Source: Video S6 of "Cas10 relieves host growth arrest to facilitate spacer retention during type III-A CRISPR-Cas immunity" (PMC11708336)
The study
The authors give Staphylococcus aureus RN4220 a plasmid-borne S. epidermidis type III-A CRISPR system with chosen spacers, add phage, and test what the RNase Csm6 and the nuclease Cas10 contribute to the response.

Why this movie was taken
It belongs to a set using catalytically dead Csm6 (dCsm6) with different spacers. By its caption, these cells carry spc47, matching a late-expressed phage transcript (gp47); the main text's video numbering may instead imply spc36, matching the downstream part of the early transcript. Phase contrast is grey; green is GFP encoded by the phage ΦNM4γ4gfp, so it reports phage gene expression in a cell. Single field in a microfluidic chamber at 37°C: about 2 h in medium, phage for 20 min, then medium. Phase images every 2 min, GFP every 10 min. Labels run from '0 min pre-infection' to '600 min post-infection'; the clock appears to restart at infection. Scale bar 10 µm.

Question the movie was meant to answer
Without Csm6 activity, what happens to cells carrying this spacer after phage is added, in green signal, division and cell integrity, and when?

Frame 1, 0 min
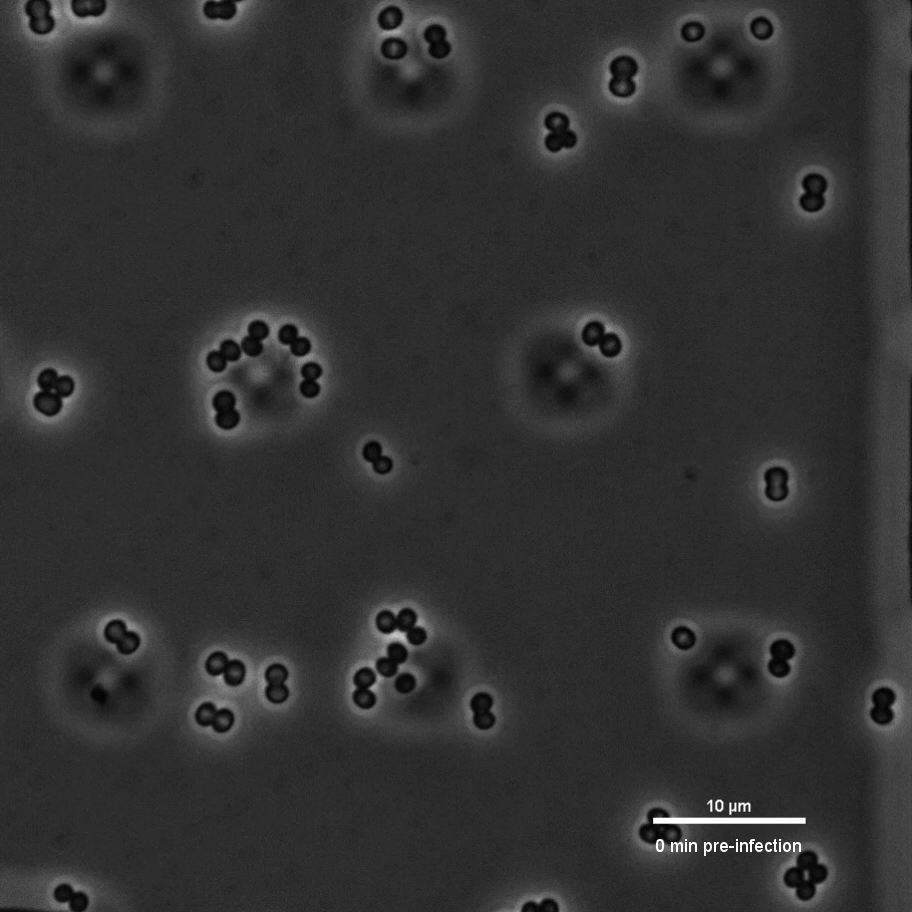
These Staphylococcus aureus cocci carry a plasmid-borne type III-A CRISPR system, whose Cas10-Csm complex uses a guide RNA to find phage transcripts rather than phage DNA. From other work, binding a matching transcript switches on two activities in Cas10. Its nuclease cuts DNA, and its Palm domain makes cyclic oligoadenylates, which normally activate Csm6 to degrade host and phage RNA indiscriminately and halt growth. Here Csm6 is catalytically dead, so defence rests on Cas10's DNase, with Csm3 cutting the bound transcript.

Timing should matter, because the complex cannot act until its target is transcribed. If the spacer is spc47, as captioned, the phage could copy its genome before detection; spc36 would allow earlier recognition. The movie asks whether infected cells clear the phage, stall or lyse.

For now the cells are uninfected, and no GFP is visible, as expected before any phage genes enter. Most sit as pairs, with some singles, triads and tetrads, because staphylococcal daughters stay attached after septation and successive division planes change orientation. Several pairs are still broadly joined, suggesting recent or ongoing division. The bodies are uniformly phase-dark and smooth-edged, so their envelopes look intact. Growth itself cannot be judged from one frame, but the sparse cells have ample room to divide.

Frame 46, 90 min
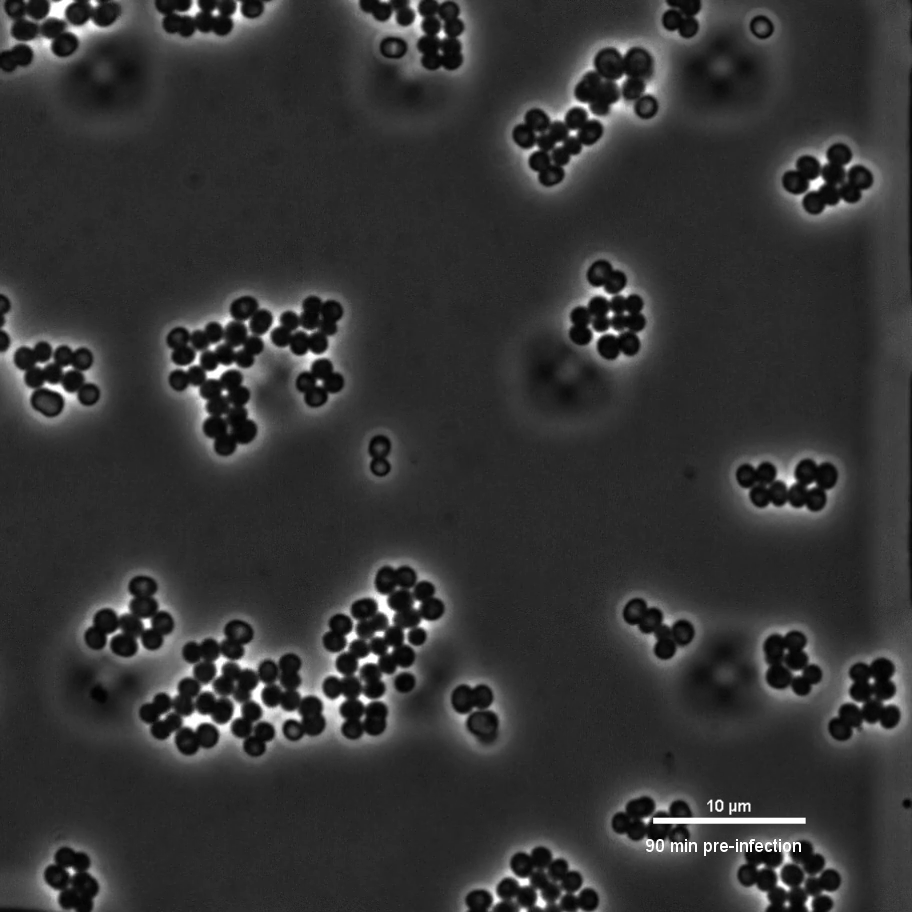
Most cells are growing exponentially before phage arrives, so carrying the CRISPR plasmid with dead Csm6 does not by itself stop division. The isolated pair at mid-height near the chamber's right edge becomes a tetrad by about 30 min and eight cells by about 76 min. Across the whole field cell number roughly triples in 90 min, a doubling about every 50 min that quickens slightly toward the end. Daughters stay attached as septation planes alternate, building flat, irregular clusters rather than chains.

A minority lag or fail without any phage. One central pair has not divided by 90 min, and a single coccus near the top stays single. In the left-hand cluster, a cell that was already large stays undivided and turns paler while its neighbours divide; another in the lower centre becomes large and misshapen. Paler phase contrast suggests diluted cytoplasm or a damaged envelope, perhaps from loading stress or plasmid loss if antibiotic is present. These cells set a baseline: later arrest or swelling alone will not prove infection. GFP remains absent, as expected.

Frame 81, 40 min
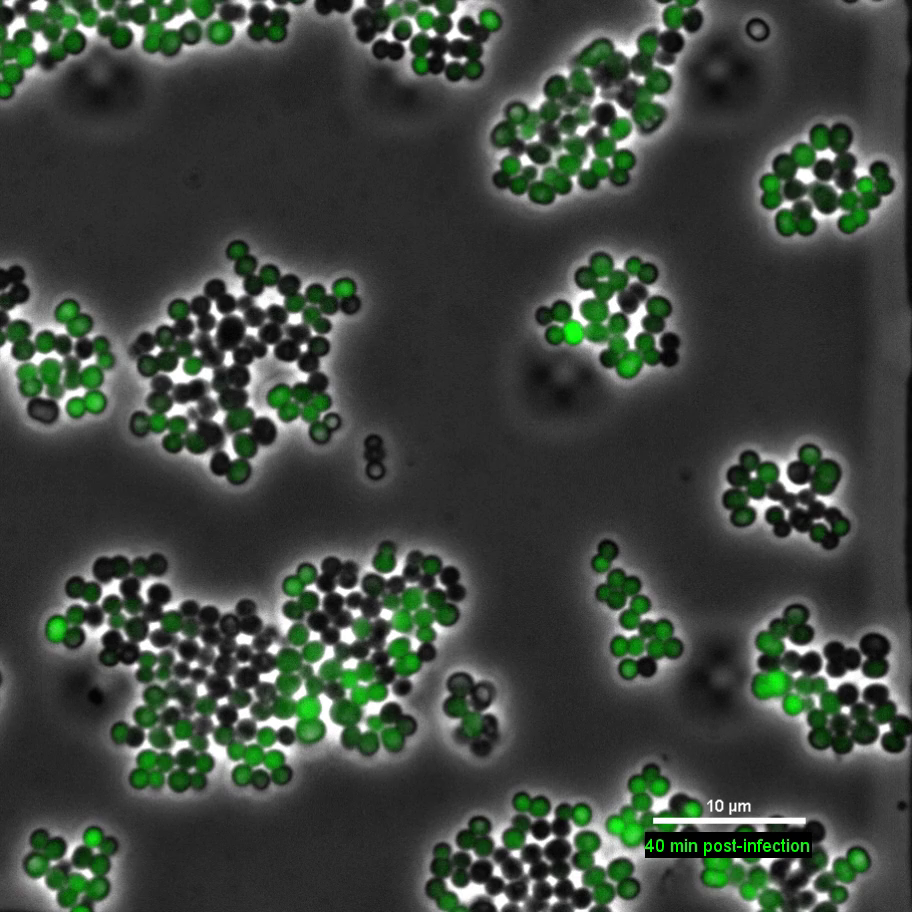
Phage DNA has entered many cells and is being expressed, so immunity has not blocked early infection. The first faint GFP shows at 30 min in only a handful of cells, one or two per cluster; by the next sample, at 40 min, more than half of the cells carry it. Brightness varies widely between neighbours, probably reflecting phage dose, time of entry and how far Cas10 has cleared phage DNA. In the large bottom cluster GFP favours the lower and right-hand margins over the core, suggesting outer cells shield inner ones; dark cells may be uninfected or have cleared phage early.

The clusters keep growing through phage addition, but more slowly: cell number rises by about a third in 40 min, a doubling time near 100 min against about 50 min before phage. Some bright cells look enlarged. Infection or Cas10 activity could be slowing division without Csm6, but the medium change and crowding could contribute. I see no widespread lysis. The signal alone cannot distinguish spc47 from spc36.

The slow central pair became a triad around phage addition, and it remains GFP-negative, as does the pale swollen cell.

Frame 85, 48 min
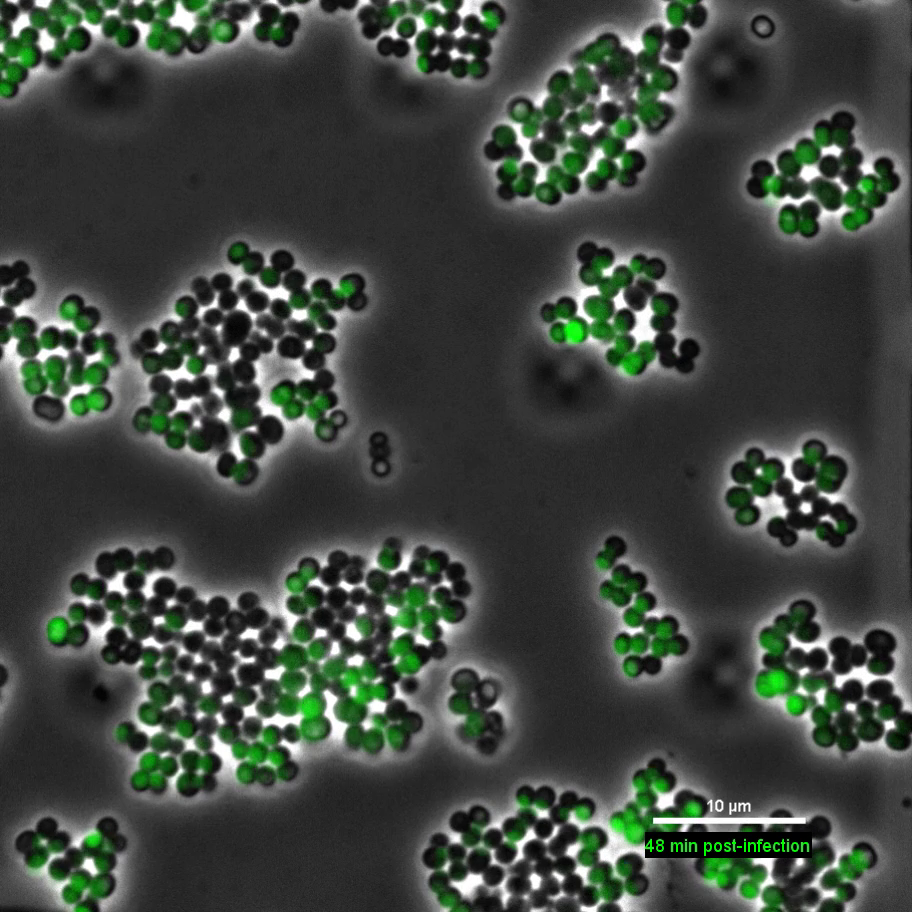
Several clusters are still spreading, so infection has not imposed a uniform growth arrest, even where many cells carried GFP at 40 min. Cells of the upper-right and lower-left clusters push outward at the rim, and the dark cells beside the central GFP-rich cluster extend into a small protruding group. Some of this is rearrangement, but cell number across the field rises by about 5% in these 8 min, so some cells are still dividing, at roughly half the pre-infection rate. Without Csm6's indiscriminate RNA degradation, continued growth would be plausible.

Phage expression cannot be followed here: the GFP pattern is held over from 40 min while the cells move, so the dark crescents and half-lit cells are not clearance or redistribution of protein. Cell bodies remain phase-dark with no clear new lysis, so neither phage release nor successful clearance is yet evident. The slow triad and the pale swollen cell are unchanged.

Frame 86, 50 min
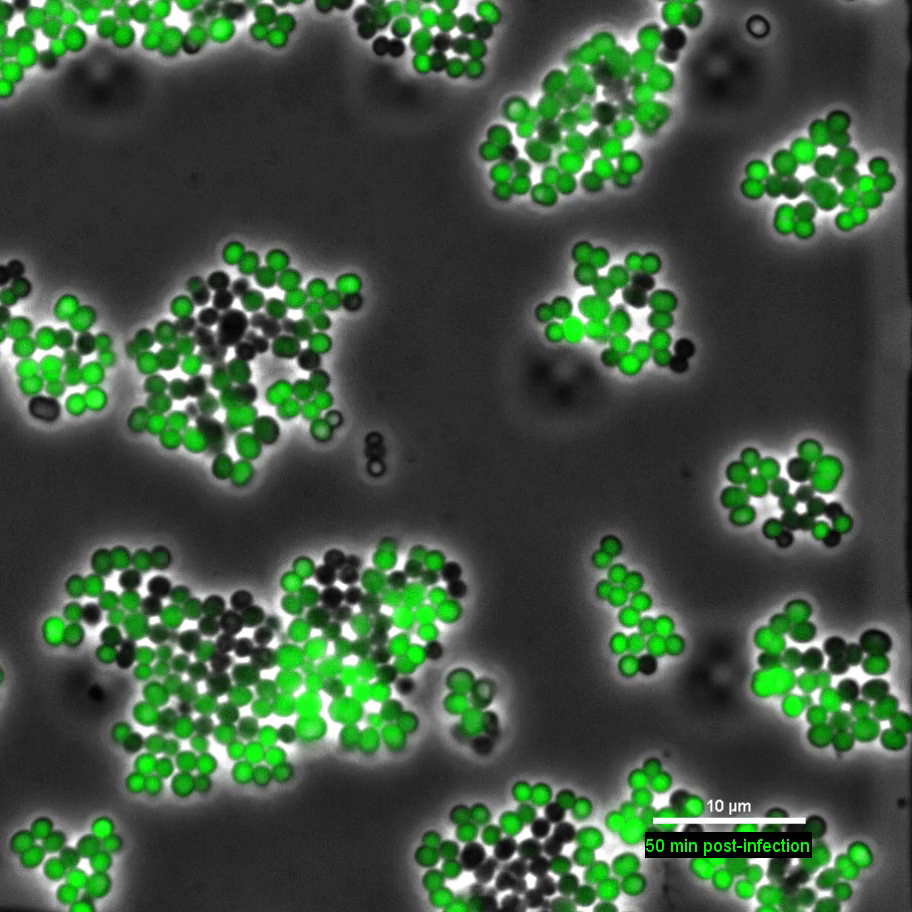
Phage gene expression has risen sharply and now reaches most cells. Because GFP is refreshed only every 10 min, this jump is the accumulation since 40 min, not a two-minute burst. Many cells that were dark at 40 min now carry GFP, including much of the lower interior of the large bottom cluster, so they had neither escaped infection nor cleared phage before expression. Later entry, slower expression or GFP maturation probably explains the lag. With no clear lysis, a second infection round is not needed to explain it.

Several of the brightest cells in that cluster are enlarged, yet still intact. Cas10 has therefore not prevented GFP build-up, though stable GFP could outlast phage DNA that has been cut.

Dark cells persist in cluster cores, fitting shielding, but also at some edges, such as the pair on the central cluster's protrusion, so position is not the whole explanation. The misshapen lower-central group now expresses GFP, so at least some of its cells can still make protein. The slow triad remains dark.

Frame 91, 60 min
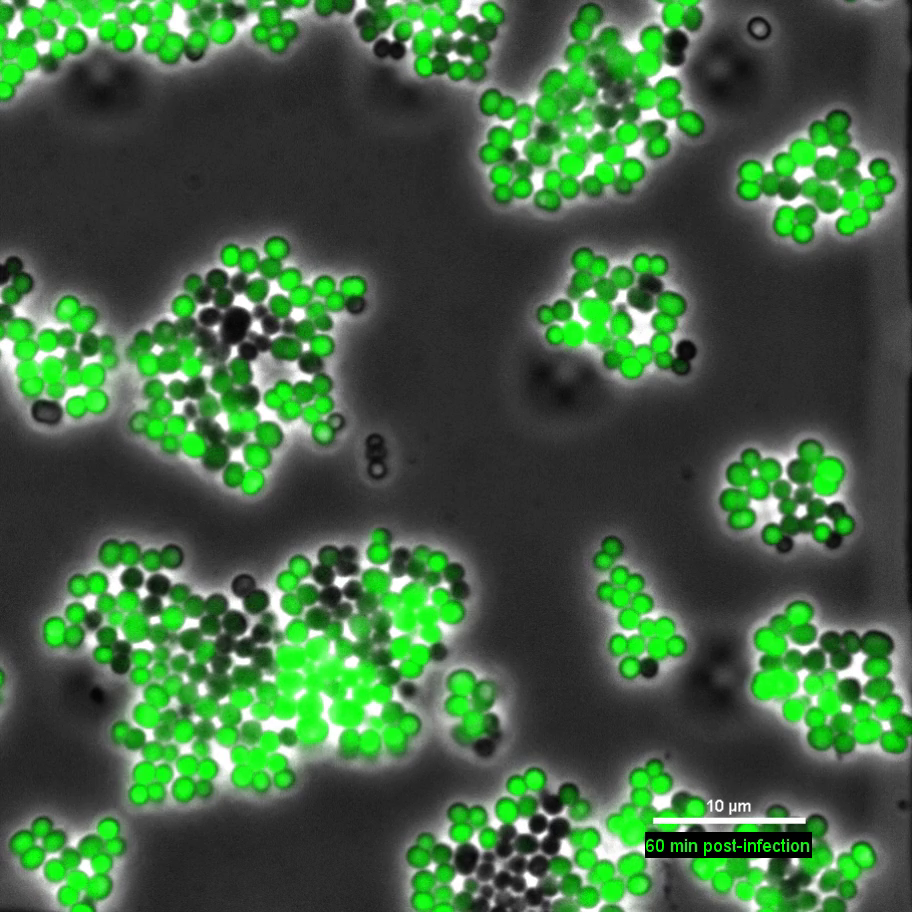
Infected cells keep accumulating phage-encoded GFP while staying intact, so Cas10 has not yet visibly shut off phage expression in most of them. GFP rises again across most clusters, most strongly in the lower part of the large bottom cluster, where the display is near its ceiling and may hide further differences. Some cells that were dark or faint at 50 min now glow weakly, including the row along the top of the right-edge cluster, which fits late entry or slow expression.

About one cell in eight remains dark, notably in the cores of the left-central and bottom-edge clusters, the slow triad and one cell of the central cluster's protruding pair. They may be uninfected or have cut phage DNA early.

The upper-right cluster spreads and loosens, probably through growth plus rearrangement of crowded cells; across the field cell number and occupied area each gain about 5% in these 10 min, so division is slow but not stopped. With no clear lysis 20 min after GFP was widespread, Cas10 may be restraining the lytic programme, but staggered infection could also explain the delay.

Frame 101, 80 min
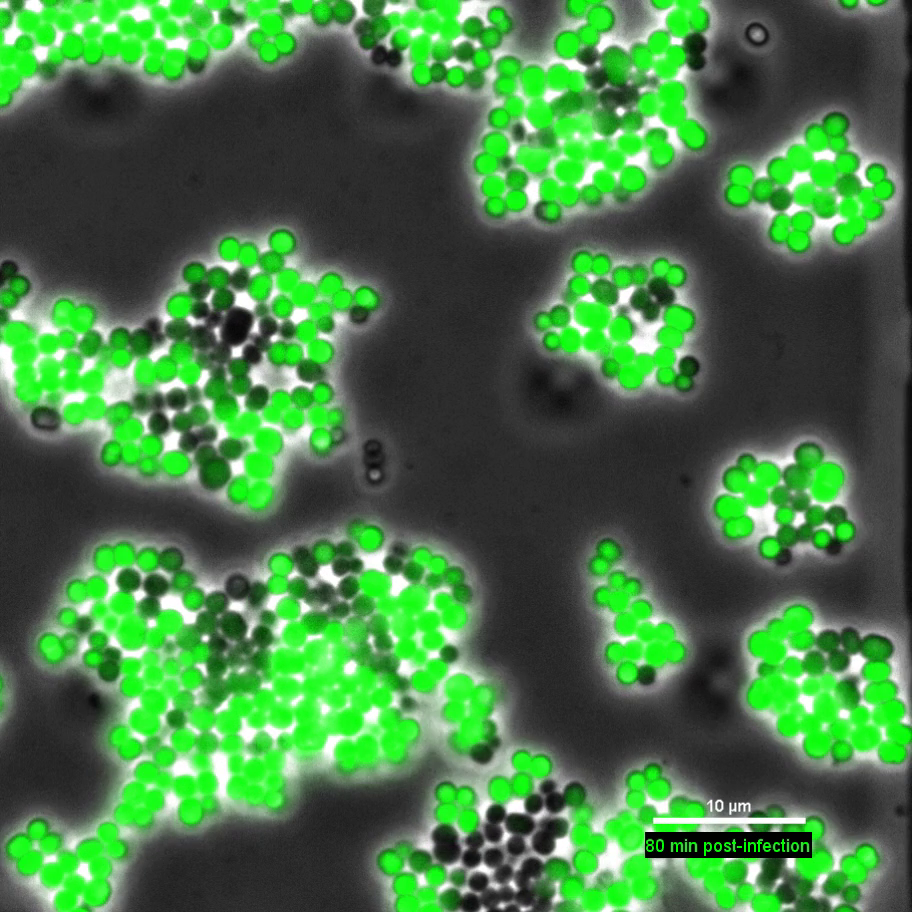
Infected cells keep making phage-encoded GFP while division falters. Across the field cell number rises only about 6% in these 20 min, against a pre-infection doubling time of about 50 min. In the sparse elongated cluster right of centre, where cells can be followed, nearly all are GFP-positive and their number hardly changes. Many bright cells look larger, though near-ceiling GFP exaggerates their outlines, so they may be gaining mass without completing septation. With Csm6 dead, phage takeover or Cas10's DNA damage could cause this; an unprotected control is needed to decide.

GFP steps up at 70 and again at 80 min, even in weak cells, and the dark cell on the central cluster's protrusion now shows faint signal. The bottom-edge cluster's core remains dark while its rim moves outward, suggesting its uninfected or cleared cells still grow.

The two left-hand clusters meet, through growth and rearrangement. I see no clear lysis, so release is delayed or blocked, but rising GFP argues against complete clearance in most cells.

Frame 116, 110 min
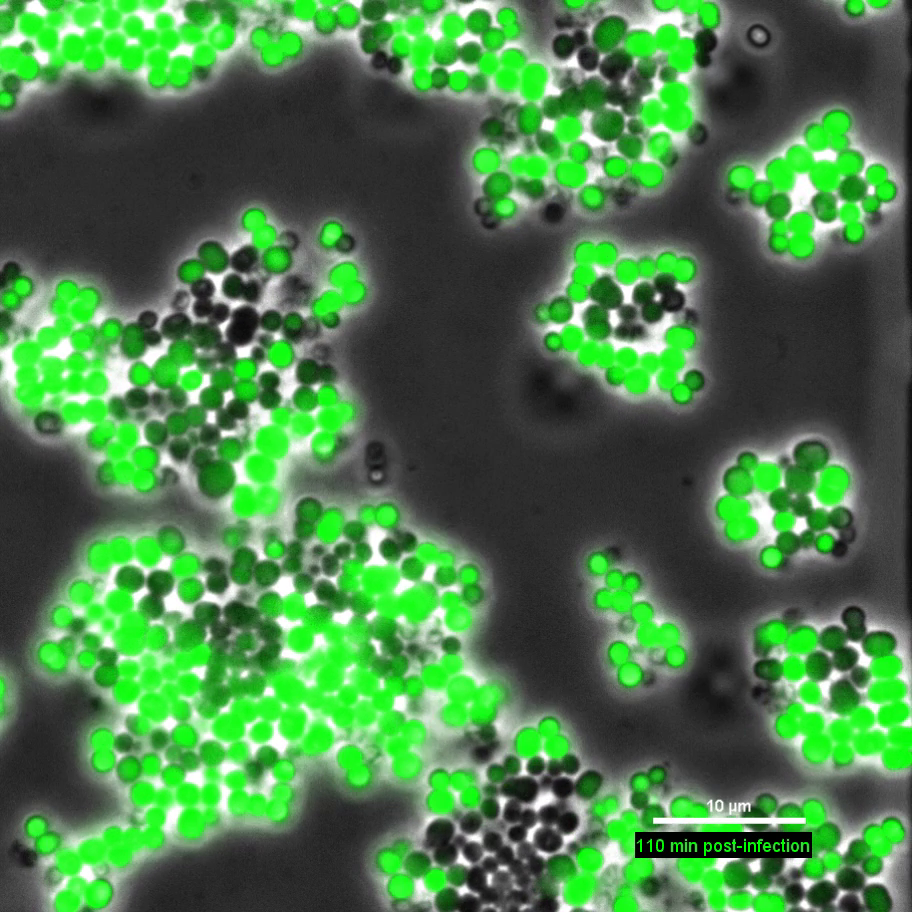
Some infected cells have begun to lyse, so Cas10 without Csm6 has not protected every cell. From about 90 min, scattered cells abruptly lose both phase density and GFP, leaving pale ghosts and granular debris along the upper cluster's lower-left rim, in the left cluster's right arm, at the lower-right cluster's left edge and within the sparse elongated group. Losing both signals points to a ruptured envelope and leaked cytoplasm rather than phage clearance. Probably these cells reached late gene expression, when phage holin and endolysin breach the membrane and wall, though death from Cas10's DNA damage is possible.

The losses are staggered, and many bright, enlarged neighbours remain intact, perhaps reflecting different infection times or Cas10 restraint. Some phase-dark cells inside the upper and central clusters also look dimmer, but crowding and lost neighbour glow prevent calling this clearance. Much of the bottom-edge core still lacks GFP, so any released phage has not visibly infected it. This revises my suggestion that release might be blocked: it is at most delayed in some cells.

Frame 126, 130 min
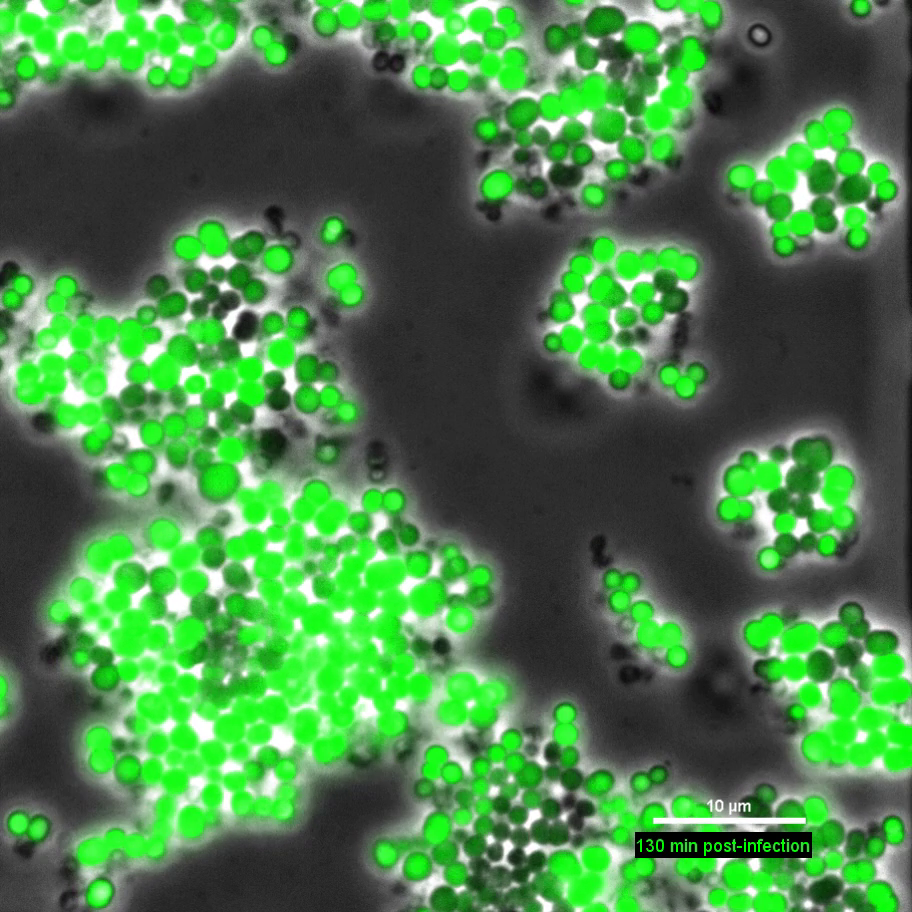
A second wave of phage expression is probably spreading through cells that escaped the first, while earlier-infected cells keep lysing. GFP steps up at 120 and again at 130 min in formerly dark or weak cells, including the cores of the central and bottom-edge clusters and the upper left-hand cluster. This comes about 30-40 min after the first lysis, close to the original delay before GFP appeared, so newly released phage is a plausible source; late entry or slow expression in the first round remains possible. Either way, most dark cells were not durably protected.

Lysis stays staggered. The sparse elongated group loses its lower-left cells by 120 min and its top cell by 130, while large bright cells in the left cluster's right arm and cells on the central cluster's right side collapse into dark debris. Many enlarged GFP-rich cells remain intact, so Cas10 may be slowing lysis, but it is not containing infection. The slow triad and one large, dense left-cluster cell remain GFP-negative.

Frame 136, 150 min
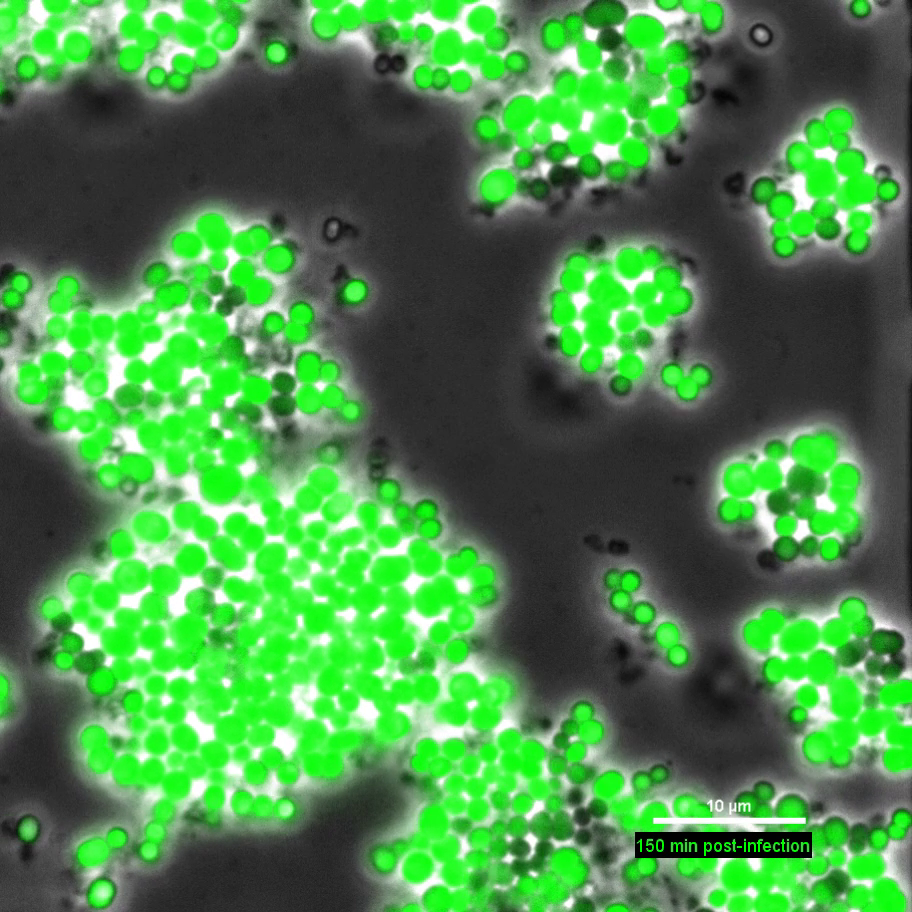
Phage expression now reaches nearly all remaining intact cells, so Cas10's DNase without Csm6 is not containing the infection. GFP rises again at 140 and 150 min, most clearly in cells that were dark or dim: much of the bottom-edge cluster's core, the left cluster's interior and the large central cells of the upper-right cluster. Their shared rise, some 50-60 min after the first lysis, supports a second round by released phage, though delayed first-round expression remains possible.

Lysis continues cell by cell. An enlarged cell leaves the sparse elongated group by 140 min, and the pair beside the left cluster is reduced to one by then. The single cell above that pair becomes a pale ghost by 150, as the upper-right cluster's leftmost cell collapses into debris. Dense GFP-poor bodies in the left cluster also break up by 140, so lack of GFP did not mark survival; some may already have been dying. Many swollen cells still hold together, so death is staggered. A dark patch remains in the bottom-edge core, and the slow triad is still GFP-negative.

